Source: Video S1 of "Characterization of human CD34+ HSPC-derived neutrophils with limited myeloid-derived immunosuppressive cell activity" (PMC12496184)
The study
The authors grow neutrophils from human CD34+ cells in serum-free Stemline II medium and compare them with neutrophils from peripheral blood (PMNs) in appearance, molecular content and function.

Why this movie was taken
It belongs to a set of four Taxiscan movies, PMNs or cultured CD16+ neutrophils, each with medium alone or with the chemoattractant fMLP. This one should be PMNs from a healthy donor with HEPES+ medium only, the negative control. Cells were lined up on a 5-micron chip at 37°C and move on uncoated glass. It is a single transmitted-light view; no fluorescent marker is described. One image every 30 s for 1 h (121 frames). No clock or scale bar is printed, and the paper does not name the lines or dark curved areas in the frames.

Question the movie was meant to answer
How do blood neutrophils behave in this chamber when no chemoattractant is added, in terms of shape, movement and direction?

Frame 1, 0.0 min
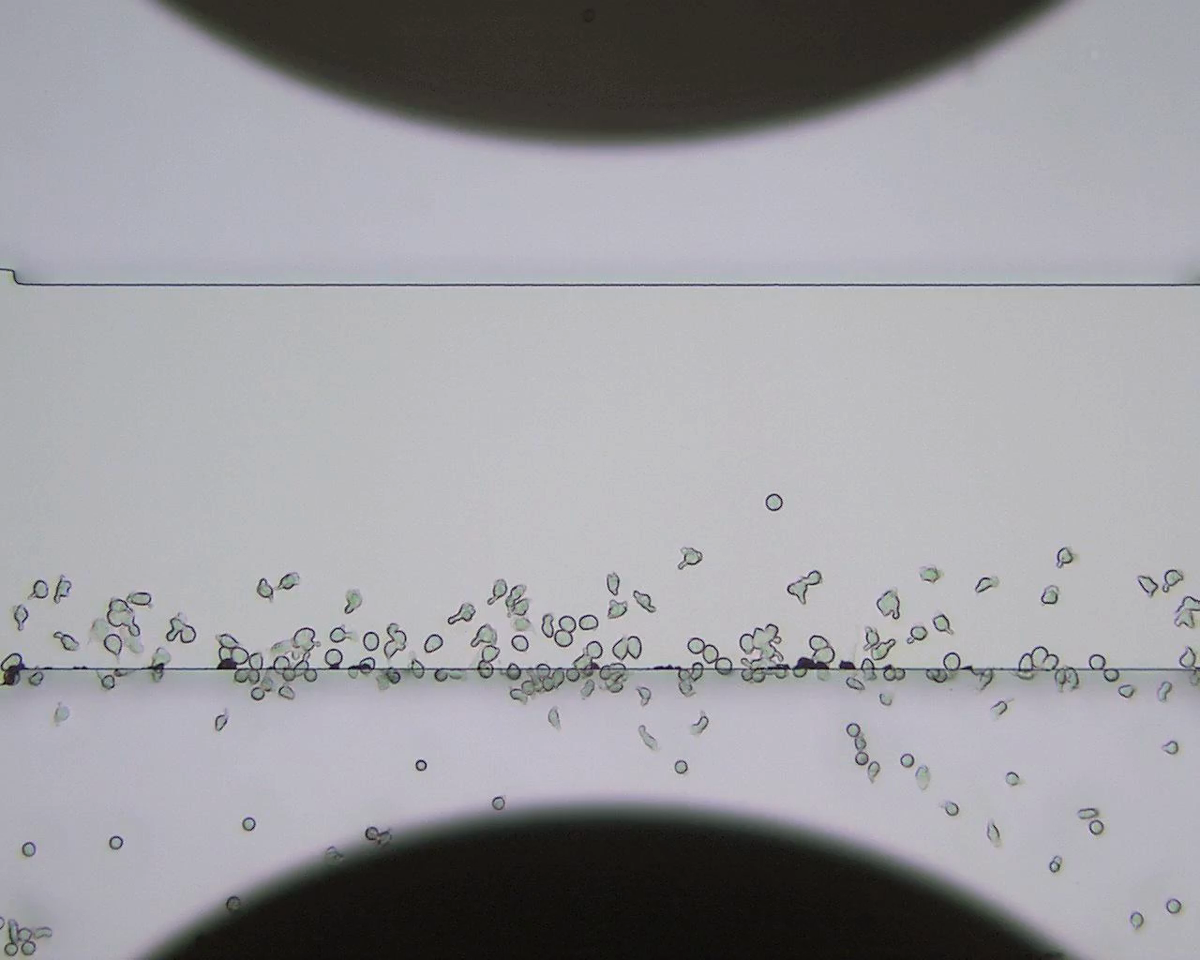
Neutrophils are short-lived blood phagocytes that crawl to sites of infection. From other work, a crawling neutrophil pushes out an actin-rich front through Rac and Arp2/3, while RhoA and myosin II contract its rear into a uropod. Bacterial peptides such as fMLP, sensed by formyl-peptide receptors, orient this axis along a gradient. Here, if the file is correctly matched, blood neutrophils receive medium only, so the test is what they do on bare glass with no intended cue: whether they polarise, crawl, and favour any direction.

The population is already mixed at the start. Most cells crowd along the loading edge, which probably borders the shallow 5-micron gap. Many are smooth and round, as expected of resting cells, but others just inside the gap are elongated or irregular, with knobs or tapered tails. These cells have broken symmetry without added chemoattractant, perhaps through handling, warming or glass contact. Their long axes point various ways, with no obvious shared orientation. Round cells in the gap look broader than those in the open compartment, probably because the low ceiling flattens them. Nearly all of the gap beyond this band is empty; the one cell farthest in is round, so it may have been carried there by loading flow. A single frame cannot show who is crawling.

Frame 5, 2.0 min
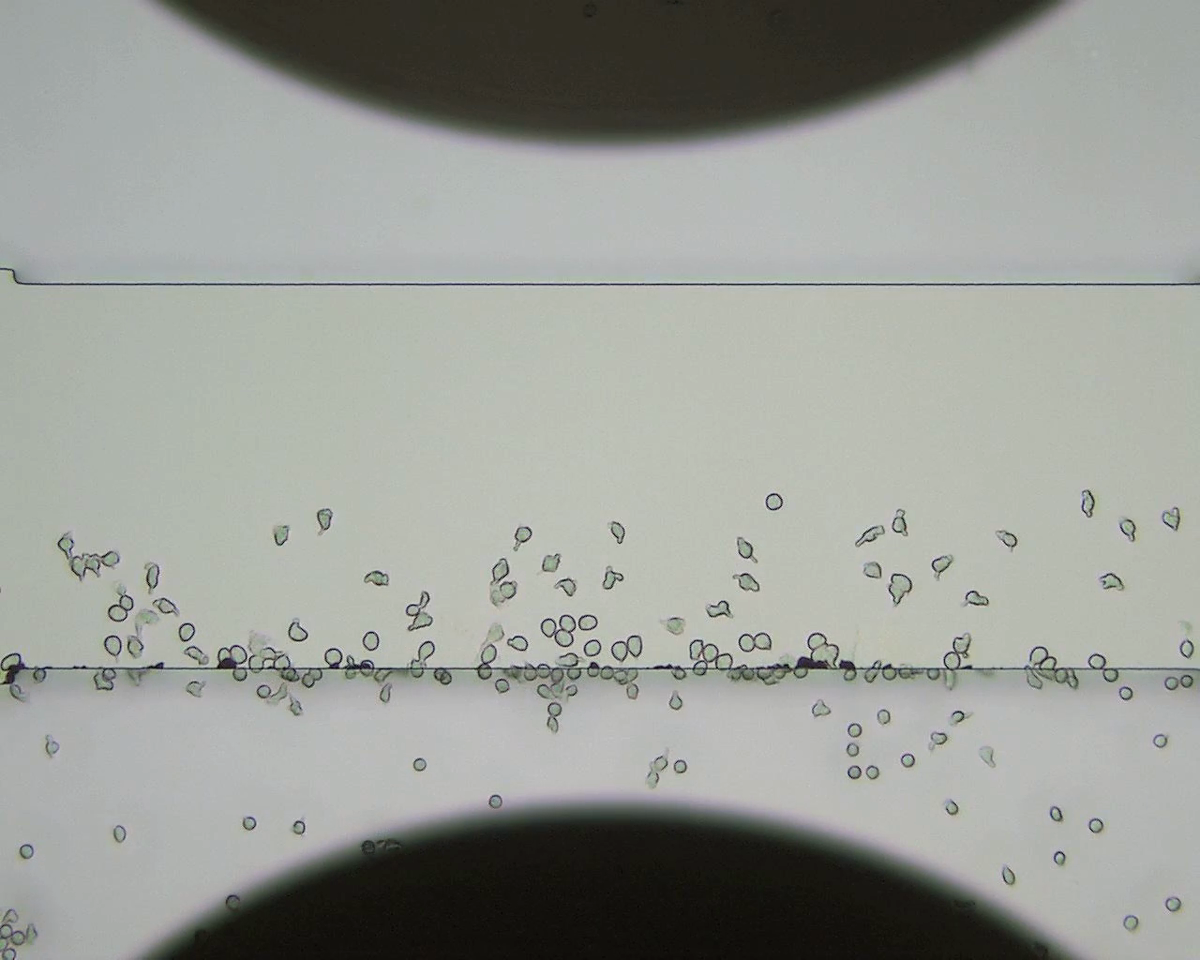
Polarised neutrophils are crawling, and most of the leading ones are moving deeper into the gap. The foremost cells advance a few cell diameters in two minutes, step by step, many with a blunt front ahead and a narrow tail, probably the uropod, trailing toward the loading edge. This fits actin-driven protrusion coupled to myosin-driven rear retraction. Flow is an unlikely cause, since round neighbours, including the lone cell farthest in, stay put.

The population is therefore split between motile polarised cells and stationary round ones: of 34 cells that could be followed inside the gap, 13 moved more than one diameter. Some crawlers go sideways, and a few irregular cells also move in the open compartment, so movement is not uniform.

The earlier lack of shared orientation is giving way to an inward bias. Random spreading from a crowded edge into empty space could give this, as could cell-released attractants such as LTB4. A strong fMLP response looks different already: in the companion movie that is most likely blood neutrophils with fMLP, 32 of 35 cells moved that far in the same two minutes, leaving hardly any cell behind.

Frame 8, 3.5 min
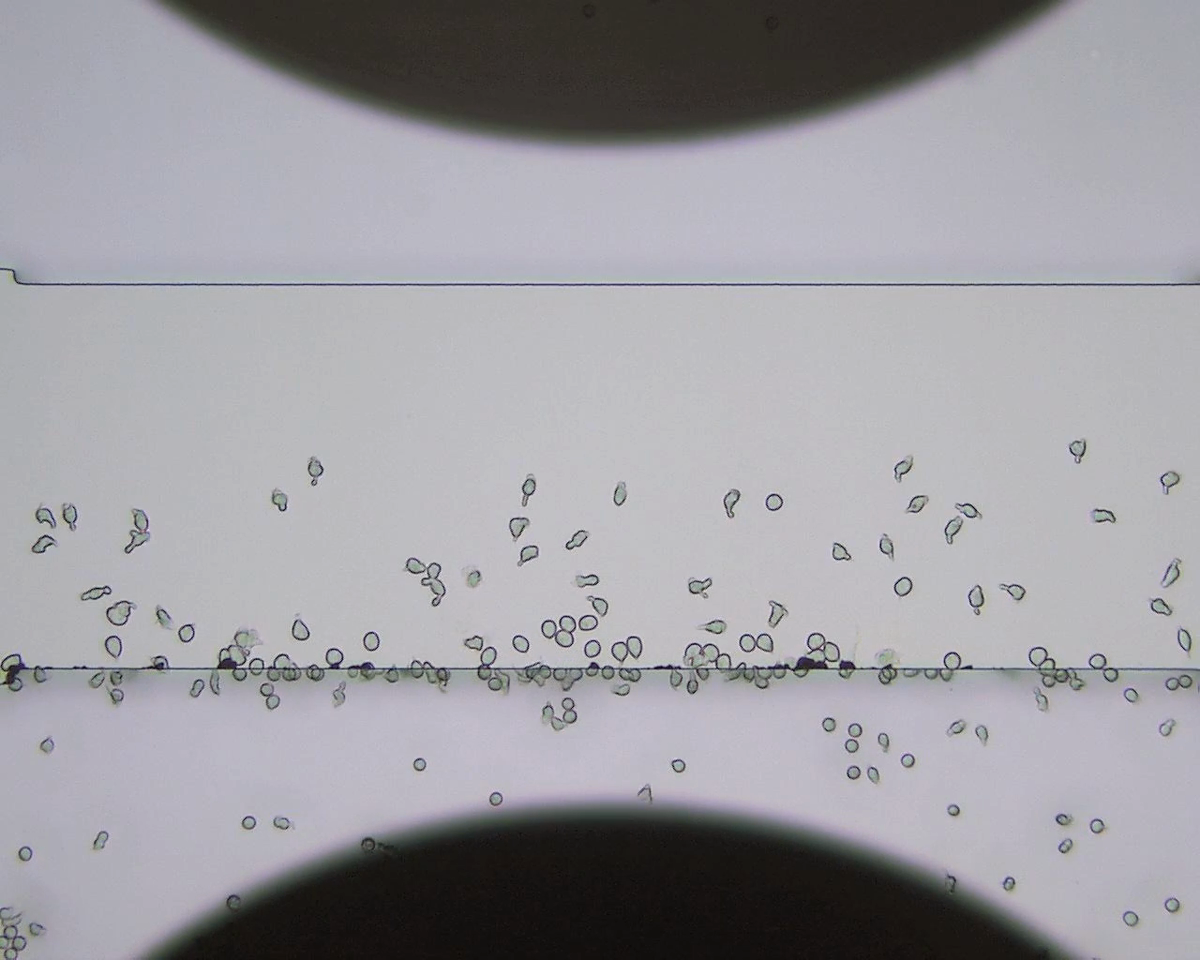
Polarity in the crawling neutrophils lasts for minutes, but it is not locked to one direction. The foremost cells have gone on inward by about three cell diameters in 90 s, many with a narrow tail behind, and several have passed the lone round cell, which still has not moved. Stable separation of an actin-rich front from a myosin-rich rear could sustain such runs without an outside gradient.

Other crawlers deviate: one near the front has turned sideways, several travel along the loading edge, and one drifts slightly back toward it. That variety leans toward weak or no guidance, but inward travel still dominates. The leading row is a self-selected sample, since only inward-moving cells can reach it.

Resting and motile states are also exchangeable. In the open compartment, at least two round cells have elongated, and one of them has shifted while its round neighbour stayed put. Activation is therefore cell by cell, possibly triggered by glass adhesion, and is not confined to the shallow gap.

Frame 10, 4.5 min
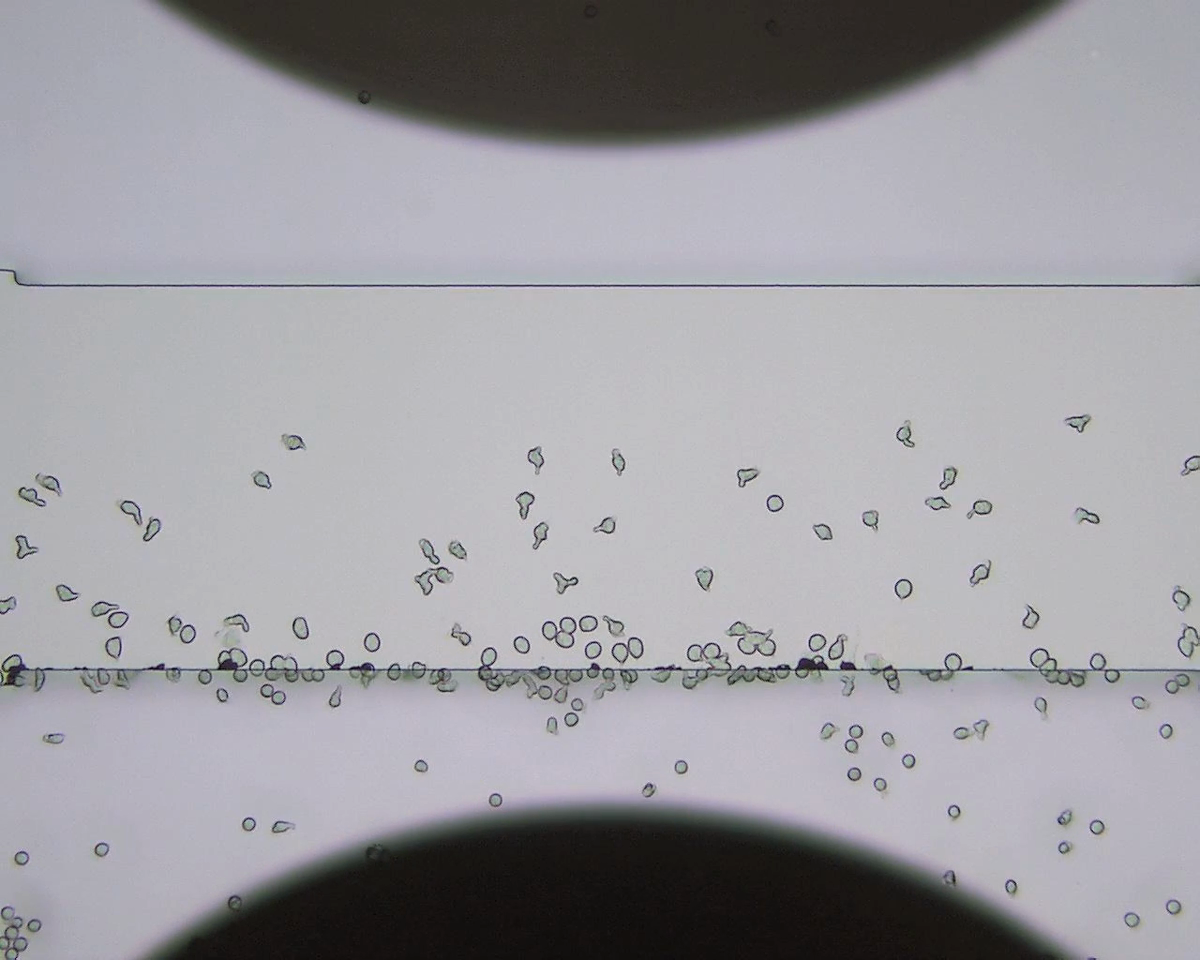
The crawling neutrophils keep their inward bias while some rebuild their fronts, so steering is active even though speed hardly changes. Several leaders gain roughly two cell diameters in this minute, trailing tails behind them. The foremost cell ends broad and forked, and the crawler passing the lone round cell goes from narrow to Y-shaped. Competing actin-rich protrusions probably cause this; one usually wins and sets the new heading. Another leader veers sideways. Such splitting occurs with or without a gradient, so it does not settle the fMLP question.

Near the loading edge, one crawler backs up and another moves sideways until both touch a stationary round pair. This weakens the idea of one strong inward cue, though chance contact or local attraction could explain it.

In the open compartment, several elongated cells become round without leaving their places, showing that polarity is reversible there, perhaps through weak adhesion. A cell newly visible across the gap has no crawling track, so it probably drifted in.

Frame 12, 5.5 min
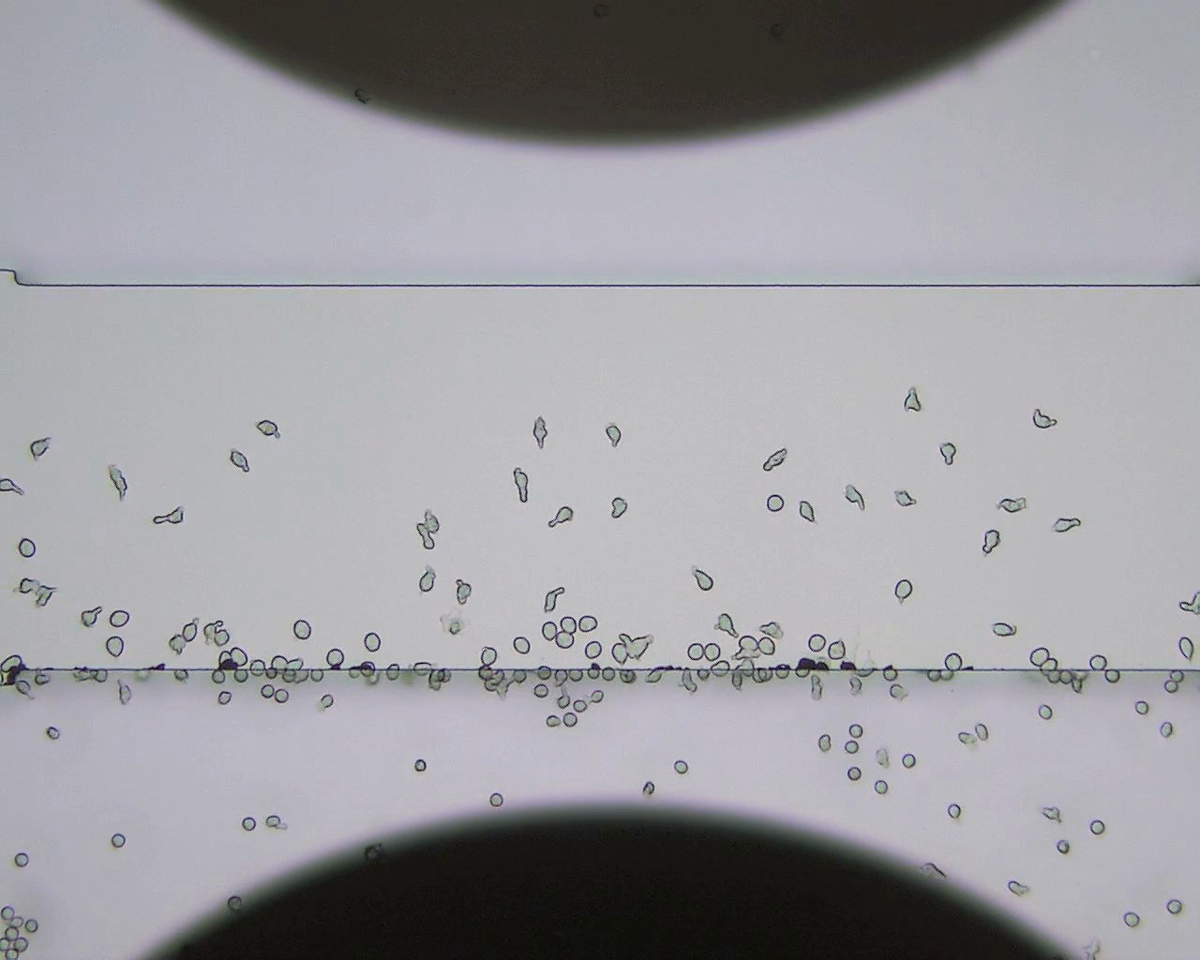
The forks seen a minute ago have resolved, so the crawling neutrophils are settling on one front each, without sharing a heading. The forked leader now runs sideways with its tail trailing, while the Y-shaped cell beside the lone round cell has become a single elongated body heading obliquely inward. Probably one actin-rich protrusion won and the other collapsed. The new foremost cell gains about two cell diameters inward, yet two close neighbours behind it crawl sideways in opposite directions. Such divergence argues against a strong local gradient, although inward travel still leads overall.

Polarity also collapses inside the gap: one Y-shaped cell becomes oval, then round, without moving. Weak adhesion in the open compartment therefore cannot be the whole explanation for rounding; loss of front signalling, perhaps Rac activity, is a possible cause. Elsewhere two crawlers converge until they touch while a nearby cell backs toward the loading edge, which could be chance or local attraction.

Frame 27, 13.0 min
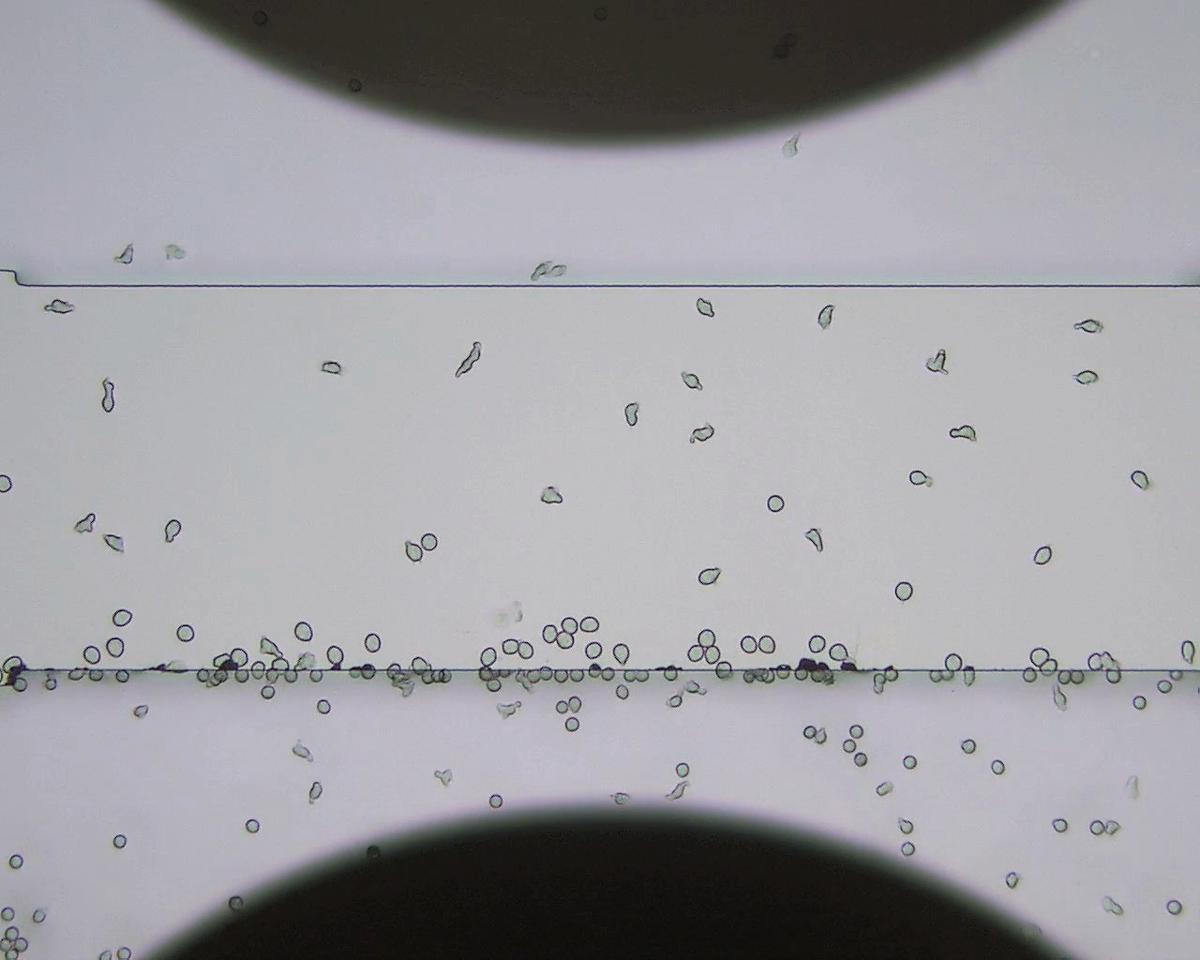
The crawling neutrophils have spread across the whole gap, and the fastest have left it since 11 min, as dispersal of independent crawlers from a crowded edge would predict. In the companion movie that is most likely blood neutrophils with fMLP, cells crawl at about the same pace, roughly 1.5 diameters per minute, but advance as one band. Here they are strung out from edge to edge because headings differ and many never start, so guidance rather than speed is what is missing.

Two pairs cross the far edge by about 12 min. The members of each pair began several cell diameters apart and converged before leaving, which could be chance or local attraction. Other leaders stall inside that edge: two end with their long axes parallel to it, and a third runs sideways, then ends slightly farther back. Such stalls fit weak guidance, though an edge could also delay cells briefly.

Motility is also intermittent. Several crawlers stop mid-gap and round up, staying in place for minutes; one later regains a small tail, so the motile program probably pauses rather than ends.

The lone round cell and many round cells near the loading edge have not moved at all. The advance therefore still comes from a motile subset.

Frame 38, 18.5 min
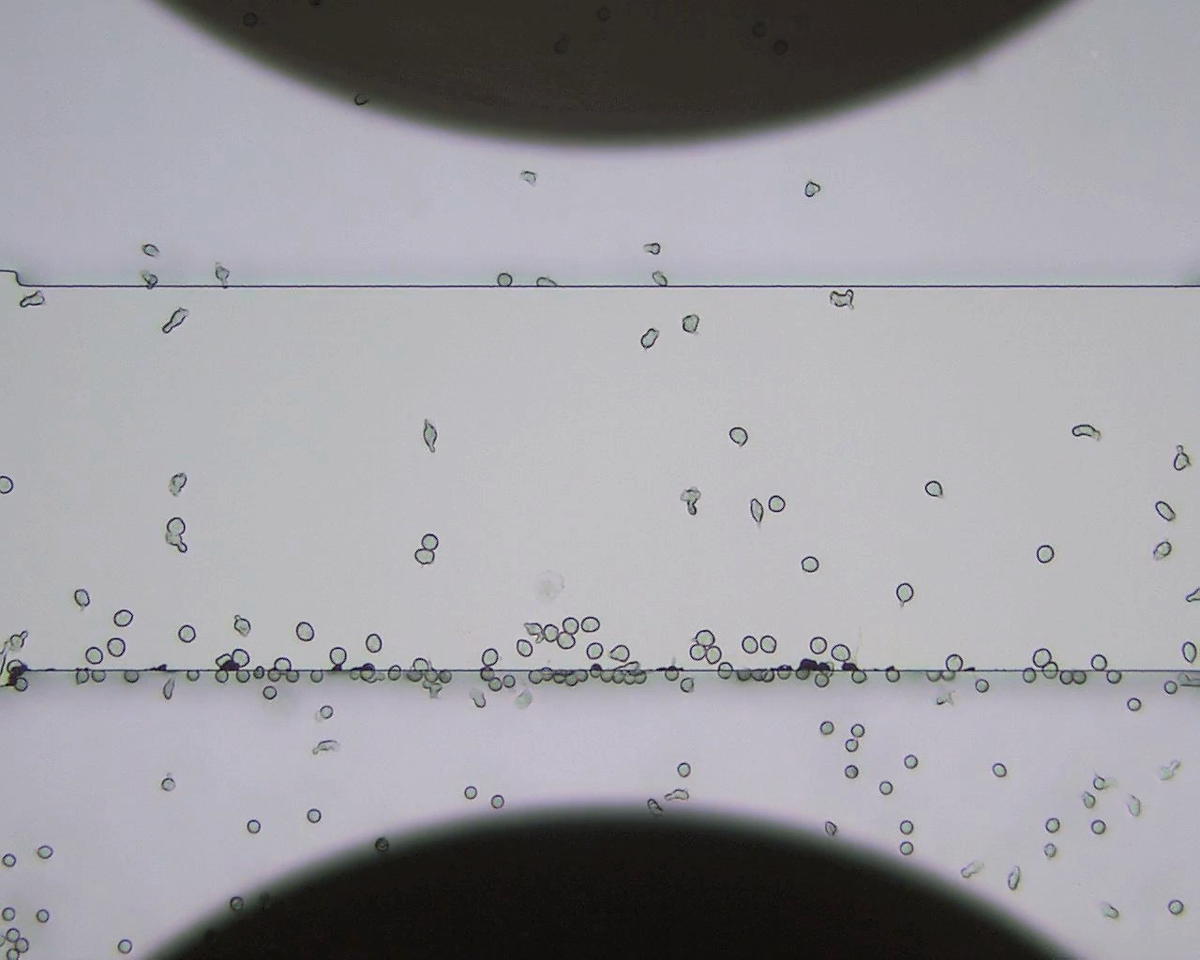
The crawling neutrophils now make sustained runs in opposing directions, the clearest sign yet that no strong outside gradient is steering them. Three that had reached the far half of the gap crawl back toward the loading edge by several cell diameters, two as neighbours and one far from them. Another runs sideways throughout, while others still advance and cross. Between 13 and 15 min, inward movers are only 8 of the 17 cells that shift more than one diameter. Persistent internal polarity with slow turning could produce this; the early inward bias was probably largely dispersal from the crowded edge.

The far edge delays cells only briefly: one lying parallel to it crossed within two minutes. About nine neutrophils are now outside, but several round up at the lip. The central exiting pair separates, one staying rounded while its partner moves on, so their attraction was not lasting.

The motile program also cycles in place: one mid-gap crawler rounds by 16 min, elongates at 17.5 min, then rounds again, and another farther in stops by 14.5 min and then only nudges out short projections. Such pausing suggests unstable front signalling, perhaps fluctuating Rac, rather than exhaustion. The lone round cell remains inert as a new crawler reaches its side.

